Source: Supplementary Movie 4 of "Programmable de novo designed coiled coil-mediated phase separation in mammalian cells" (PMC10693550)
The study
The authors design proteins made of short coiled-coil segments that pair weakly with chosen partners, joined by linkers. They express them in mammalian cells and test how segment number, strength and arrangement affect where the proteins go, and whether this can be controlled chemically.

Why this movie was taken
It is the test of a rapamycin-controlled version. Live NIH-3T3 mouse fibroblasts were transfected with one whole chain, Cit(S1-S3)3-SAH, tagged with mCitrine (yellow), and with its partner chain split in two: BFP(S2)3-gs-FKBP, tagged with TagBFP (cyan), and FRB-(S4)3, for which no fluorescent tag is listed. Rapamycin makes FKBP and FRB bind each other, joining the two halves. 1 µM rapamycin was added before this series. Confocal, one panel, yellow and cyan merged; one image every 30 s. The printed clock appears to be min:s, starting at 19:00 and restarting at 00:00 after the hour, so the last frame, 01:30, is about 61.5 min; whether it counts from rapamycin addition is not stated. Scale bar 10 µm.

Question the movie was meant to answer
Does the distribution of the fluorescent proteins within the cells change after rapamycin, and if so when, where and in which cells?

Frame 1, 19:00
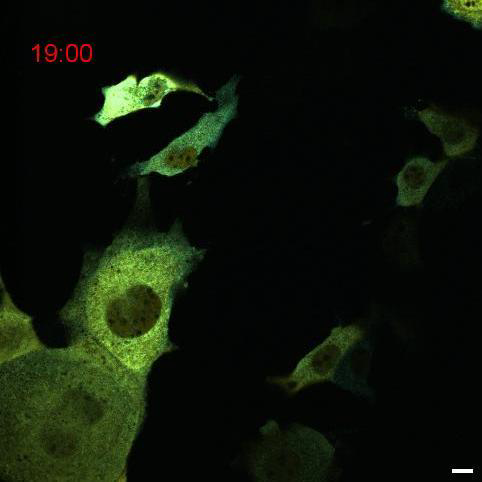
These fibroblasts carry a designed three-part system. The mCitrine chain alternates S1 and S3 segments, while its partner is split between a TagBFP-FKBP half bearing three S2 segments and an untagged FRB half bearing three S4 segments. Presumably S1 pairs with S2 and S3 with S4, each pair weakly, so either half alone offers few contacts. Rapamycin should bridge FKBP to FRB and rebuild a longer partner, whose many weak contacts could crosslink chains into a network. In other multivalent systems, such networks separate from the cytosol as condensates; the test is whether that happens here.

Although rapamycin is already present, the tagged proteins still look dispersed in nearly all the cytoplasm, with fine grain and no distinct bright bodies. The exception is a few faint specks in the thin process of one dim fibroblast in the touching pair. The brightest cell is close to the display ceiling, so early clustering there would be hidden, and the FRB half is invisible. The nuclei are dimmer and retain relatively more mCitrine than TagBFP, suggesting that the TagBFP half is more strongly excluded; the dark spots inside them are probably nucleoli. Total signal and the mCitrine-to-TagBFP balance differ between cells, as expected from transient transfection. The elongated fibroblast just below the very bright one has about twice the TagBFP-to-mCitrine ratio of its neighbours, so cells may respond differently, since assembly should depend on concentration and stoichiometry.

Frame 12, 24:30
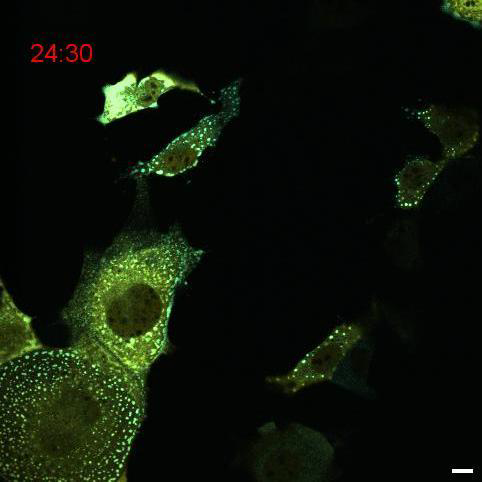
The designed proteins are now leaving the cytosol and gathering into condensate-like puncta, as expected if rapamycin is joining FKBP to FRB and raising the partner's valence past a threshold. Puncta are clear in the thin process of one of the paired fibroblasts by 19:30 and at the margin of the large flat cell by 20:00. By about 22:00-22:30 they have formed in most of the brighter cells, then they brighten while the cytosol between them dims, so they are recruiting existing protein. Their colour suggests both mCitrine and TagBFP are enriched. The cell cut off at the field edge instead gathers irregular masses at its corners.

Assembly often starts at cell edges and spreads inward: in the flat cell the margin becomes grainy about 3 min before the perinuclear region. Abundant FKBP may capture rapamycin as it enters, delaying the interior, although thinner, organelle-poor cytoplasm could favour growth there, and haze in thick cytoplasm could hide small bodies. The nuclei stay diffuse, probably because little TagBFP half is inside. In the brightest cell, dark gaps widen near the nucleus from about 23:00, which fits separation starting there too, with a dense phase that nearly fills the cytoplasm; its signal is too close to the display ceiling to time this well. Two dim cells stay diffuse, which skewed stoichiometry or subthreshold concentration could explain.

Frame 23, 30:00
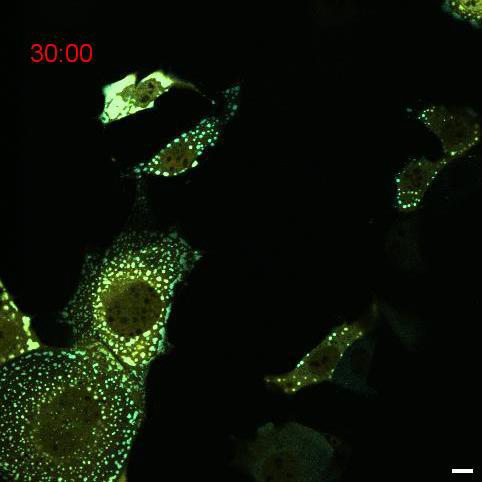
Condensation has spread inward, and the designed proteins are now coarsening into fewer, larger bodies. In the fibroblast beside the large flat cell, fine perinuclear grains become bright bodies by about 27:00-28:00 as the cytosol between them clears. Part of that brightening is not assembly, because mCitrine rises briefly in every cell around 28:00, including the large dim one that has no bodies, as a focus or illumination change would do. Fusion, ripening and continued recruitment could all contribute to the larger sizes. Irregular clumps at the flat cell's margin suggest that touching bodies stick or round up slowly.

The brightest cell's cytoplasm now looks like a nearly continuous dense phase with dark gaps, perhaps dilute pockets or organelles, around a sharply outlined nucleus cleared of bright material. With so much protein, the dense phase could occupy much of the cytoplasm, leaving the dilute phase as the inclusions. The large dim cell remains diffuse, consistent with subthreshold expression, but a dim, TagBFP-rich cell touching the spindle-shaped mCitrine-rich cell shows its first punctum at 30:00.

Perinuclear bodies look richer in mCitrine than peripheral ones, perhaps reflecting local composition or thicker cytoplasm. Nuclei remain mostly diffuse; small specks over the flat cell's nucleus could lie in overlying cytoplasm.

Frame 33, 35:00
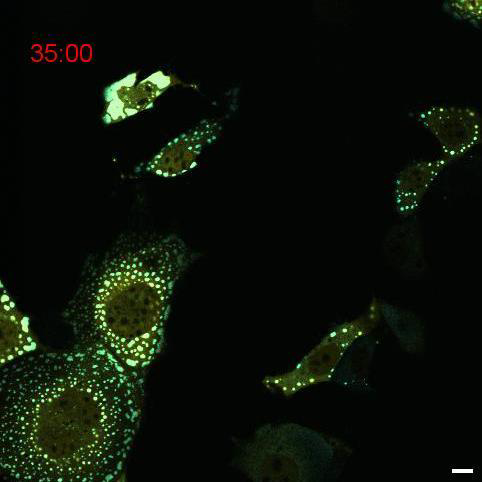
The system is now mainly coarsening: condensates merge and round up under surface tension, which suggests a dense phase that still flows, if slowly. In the brightest cell, many dark gaps have closed and the dense phase forms a few smooth-edged lobes. Around the nucleus of the fibroblast beside the flat cell, crowded bodies have become rounder and better separated, while some elongated ones look like incomplete mergers.

The dim, TagBFP-rich cell touching the spindle-shaped mCitrine-rich cell goes from one punctum to several tiny peripheral ones. It starts about 10 min after the first cells, a delay that probably reflects low or unbalanced expression; the large dim cell remains diffuse, so a threshold still fits.

Thin margins and processes dim together in several cells, so a focus shift probably explains much of the apparent loss there. It may also sharpen the flat cell's perinuclear ring. Nuclei stay mostly diffuse, though new specks over the brightest cell's nucleus could be inside it or in nearby cytoplasm.

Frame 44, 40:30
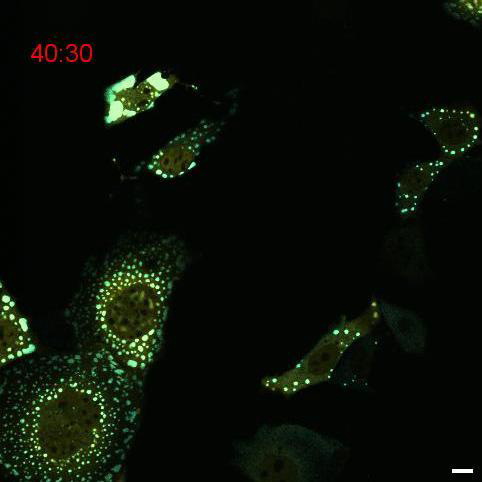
The condensates are now mostly maturing, with no new wave of assembly. In the fibroblast beside the flat cell, the crowded bodies below the nucleus become fewer, rounder and better separated, and the spindle-shaped cell keeps a small set of compact bodies. The change is slower than the earlier burst, as expected once most recruitable protein is condensed. In the brightest cell, the dense phase draws into more compact lobes, though part of this could be a change of optical section. The large dim cell stays diffuse.

The new feature is mCitrine-rich patches within the nuclear outline of the fibroblast beside the flat cell, faint by about 37:00 and then clearer. They could be nuclear assemblies, but their blur, and the further dimming of thin margins, also fit cytoplasmic bodies above the nucleus entering an upward-drifting focal plane. Perinuclear bodies meanwhile lose some of their mCitrine bias, so I now suspect that bias was partly a focus offset between channels rather than composition.

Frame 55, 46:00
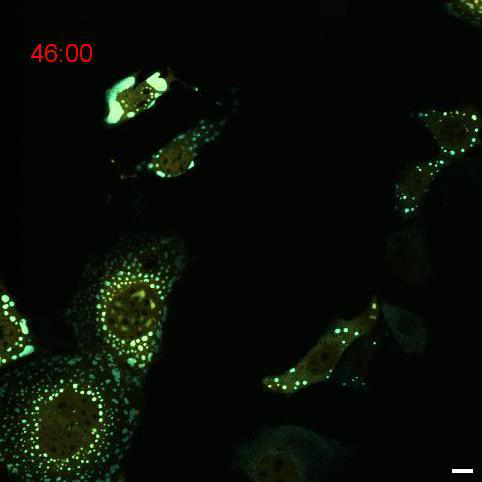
The condensates are still coarsening slowly, while the diffuse pool changes little, suggesting that most recruitable protein is already condensed. In the brightest cell, lobes along one flank that already touched now form a smoother crescent, as expected if the dense phase still flows. A small lobe that a neck joined to them at 40:30 is now a separate, compact body, while the lobe on the opposite flank keeps its shape and the specks near the nuclear outline stay about as numerous. The large dim cell remains diffuse, so rapamycin alone is still not enough at that expression level.

In the fibroblast beside the flat cell, the mCitrine-rich patches within the nuclear outline brighten steadily and stay in place. Their weak TagBFP signal could mean nuclear assemblies containing little of the TagBFP half. But bodies in the thin margins look dim and TagBFP-biased, the opposite pattern, and an mCitrine focal plane lying above the TagBFP plane would explain both. The diffuse large dim cell supports such an offset, since its edge also becomes TagBFP-biased without any assembly. I therefore still favour cytoplasmic bodies over the nucleus, though a single optical section cannot settle it.

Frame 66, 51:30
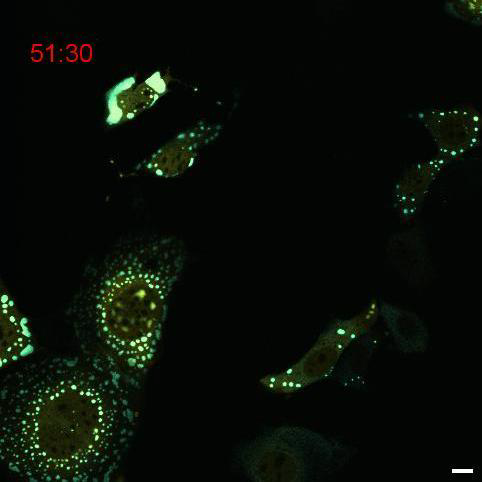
The condensates keep coarsening by slow merging, with no new assembly. In the spindle-shaped cell, two neighbouring bodies toward its upper process become one larger body, and in the fibroblast below the brightest cell, an elongated edge patch rounds up while bodies in its process become fewer and larger. At the cell cut off by the field edge, one joined body along the cell edge does the opposite, lengthening from about 8 to 11 µm and bending. A free drop would not do that, so the cell edge or its cytoskeleton is probably stretching or pinning a soft, viscous body, unless a neighbour has joined it or the section has moved. The brightest cell keeps its large lobes, and the large dim cell is still diffuse.

In the fibroblast beside the flat cell, the mCitrine-rich patches become more compact, lying between dark, nucleolus-like regions and keeping their positions. The surrounding cytoplasmic bodies look more balanced in both tags, so a focal offset alone explains the patches less well. I favoured overlying cytoplasm too strongly; slow nuclear condensation, limited by scarce TagBFP half, is now at least as likely.

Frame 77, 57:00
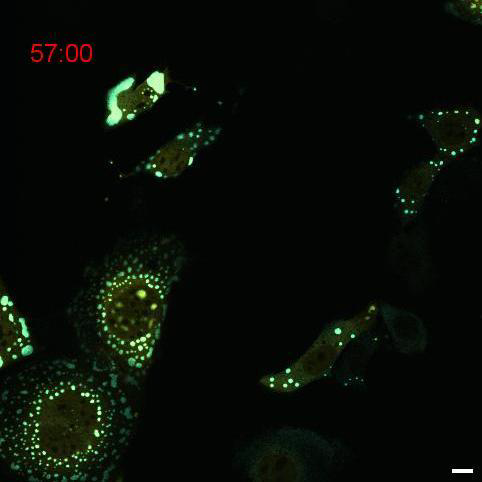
The condensates are now relaxing and merging slowly, and the clearest change is in the fibroblast beside the flat cell. Its largest mCitrine-rich patch within the nuclear outline goes from irregular to a compact, nearly round body, while some smaller neighbours stay faint and blurred. Rounding in place between nucleolus-like regions tips me toward nuclear condensates that flow. Their still weak TagBFP signal could reflect the scarcity of that half there, though one optical section cannot exclude bodies lying over the nucleus.

In the cytoplasm, the spindle-shaped cell's recently merged body rounds up within about 5 min, and an elongated clump in the cell at the field edge becomes rounder. Its bent neighbour instead necks until it looks almost divided near 54:30, then straightens into a thinner strip, about 11-12 µm long, as if drawn out along the cell edge. The brightest cell's large crescent stays elongated, probably because bigger bodies relax more slowly or are confined between nucleus and cell edge.

The large dim cell remains diffuse and no other cell begins assembling, so expression level still appears to set which cells respond.

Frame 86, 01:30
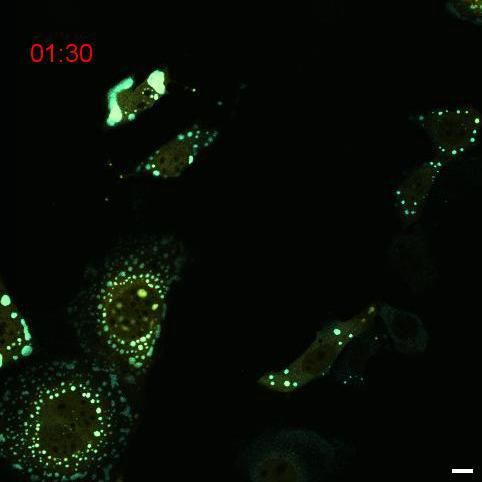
The condensates are still coarsening by fusion, with no new assembly. In the spindle-shaped cell, two adjacent bodies at its lower end become one larger body. In the cell at the field edge, a large body near the upper edge absorbs two small neighbours and is round again within about 4 min, and an elongated clump beside it also rounds up. The strip along that cell's edge keeps lengthening and thinning, to about 12 by 3 µm, and the brightest cell's crescent has not relaxed. That contrast fits a viscous dense phase that rounds up where it is free, while edge-bound material is held or drawn out by the cell.

The nuclear-looking, mCitrine-rich patches keep their places, the largest staying round, so nuclear condensation remains likely but unproven.

The large dim cell is still diffuse, as are a very faint cell below the touching pair and the small TagBFP-rich cell at the spindle's upper tip, which I had left out. The latter shows little mCitrine, so my emphasis on expression level was too narrow: a missing partner, including the unseen FRB half, could also prevent assembly.

Overall, the proteins redistribute after rapamycin, first at many cell margins and then inward, but without an untreated control here, causation remains an inference.

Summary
The design turns rapamycin binding into a change in valence. If FKBP and FRB join, the TagBFP half and the untagged half should form a longer partner, whose many weak contacts crosslink the mCitrine chain. At 19:00 both tags are dispersed through nearly all the cytoplasm, with the nuclei dimmer and relatively mCitrine-rich. Condensates are clear in one thin process by 19:30 and at the flat cell's margin by 20:00. Most brighter cells have them by about 22:00-22:30, and they reach perinuclear cytoplasm by about 27:00-28:00 as the cytosol between them clears. The brightest cell shows widening dark gaps from about 23:00, by 30:00 looks filled with a nearly continuous dense phase, and later draws it into large lobes. From about 31:00 coarsening dominates: bodies merge and round up, some within about 5 min, while large ones stay elongated and one edge-bound strip lengthens from about 8 to 12 µm. This suggests a viscous liquid that the cell edge can hold or stretch. Dimming at thin margins is probably largely focus drift. mCitrine-rich patches appear within one nuclear outline from about 37:00, and the largest is round by 57:00.

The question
Yes, the distribution changes: both tagged proteins go from dispersed at 19:00 to condensed by 30:00. The change begins at about 19:30-20:00, usually at cell edges, and moves inward. It occurs in most bright and moderately bright cells, including the brightest, where display saturation hides the start, and from about 30:00 in one dim TagBFP-rich cell. The large dim cell, a very faint cell and the small TagBFP-rich cell at the spindle-shaped cell's tip stay diffuse to 01:30. The movie answers when, where and in which cells clearly for cytoplasm, but only partly for nuclei. It cannot prove that rapamycin is the cause, because it has no untreated control. In the paper's Movie 1, an unsplit partner with the same mCitrine chain, with no rapamycin listed, already shows similar fusing bodies, which supports the valence idea. The rapamycin series in Movie 5 also opens at 20:00, so the clock probably counts from addition.

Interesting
1. Assembly starts at the edge and moves inward, about 3 min later near the flat cell's nucleus. FKBP may capture rapamycin as it enters, creating a slow front; thin cytoplasm could instead favour growth or simply reveal small bodies sooner. I am confident of the visible order, less of the cause. More rapamycin or less FKBP should shorten the delay; uncaging rapamycin uniformly should abolish the front if entry sets it.

2. One nucleus seems to form mCitrine-rich bodies late, between nucleolus-like regions. Scarce TagBFP half there could slow condensation and alter composition. The two channels appear offset in depth, since even the diffuse large dim cell's edge turns TagBFP-biased, so colour alone is weak evidence. I think nuclear condensation is likely but unproven. Z-stacks with a nuclear marker would locate the bodies, and adding a nuclear localization signal to the TagBFP half should speed their formation.

3. Expression may set the response: some cells never assemble, one dim cell starts about 10 min late, and the brightest forms lobes rather than droplets. Low concentration or missing partners could explain the silent cells, and a large dense-phase volume the lobes. I am moderately sure. Tagging the FRB half and mapping response against all three levels, at unsaturated exposure, would separate these.

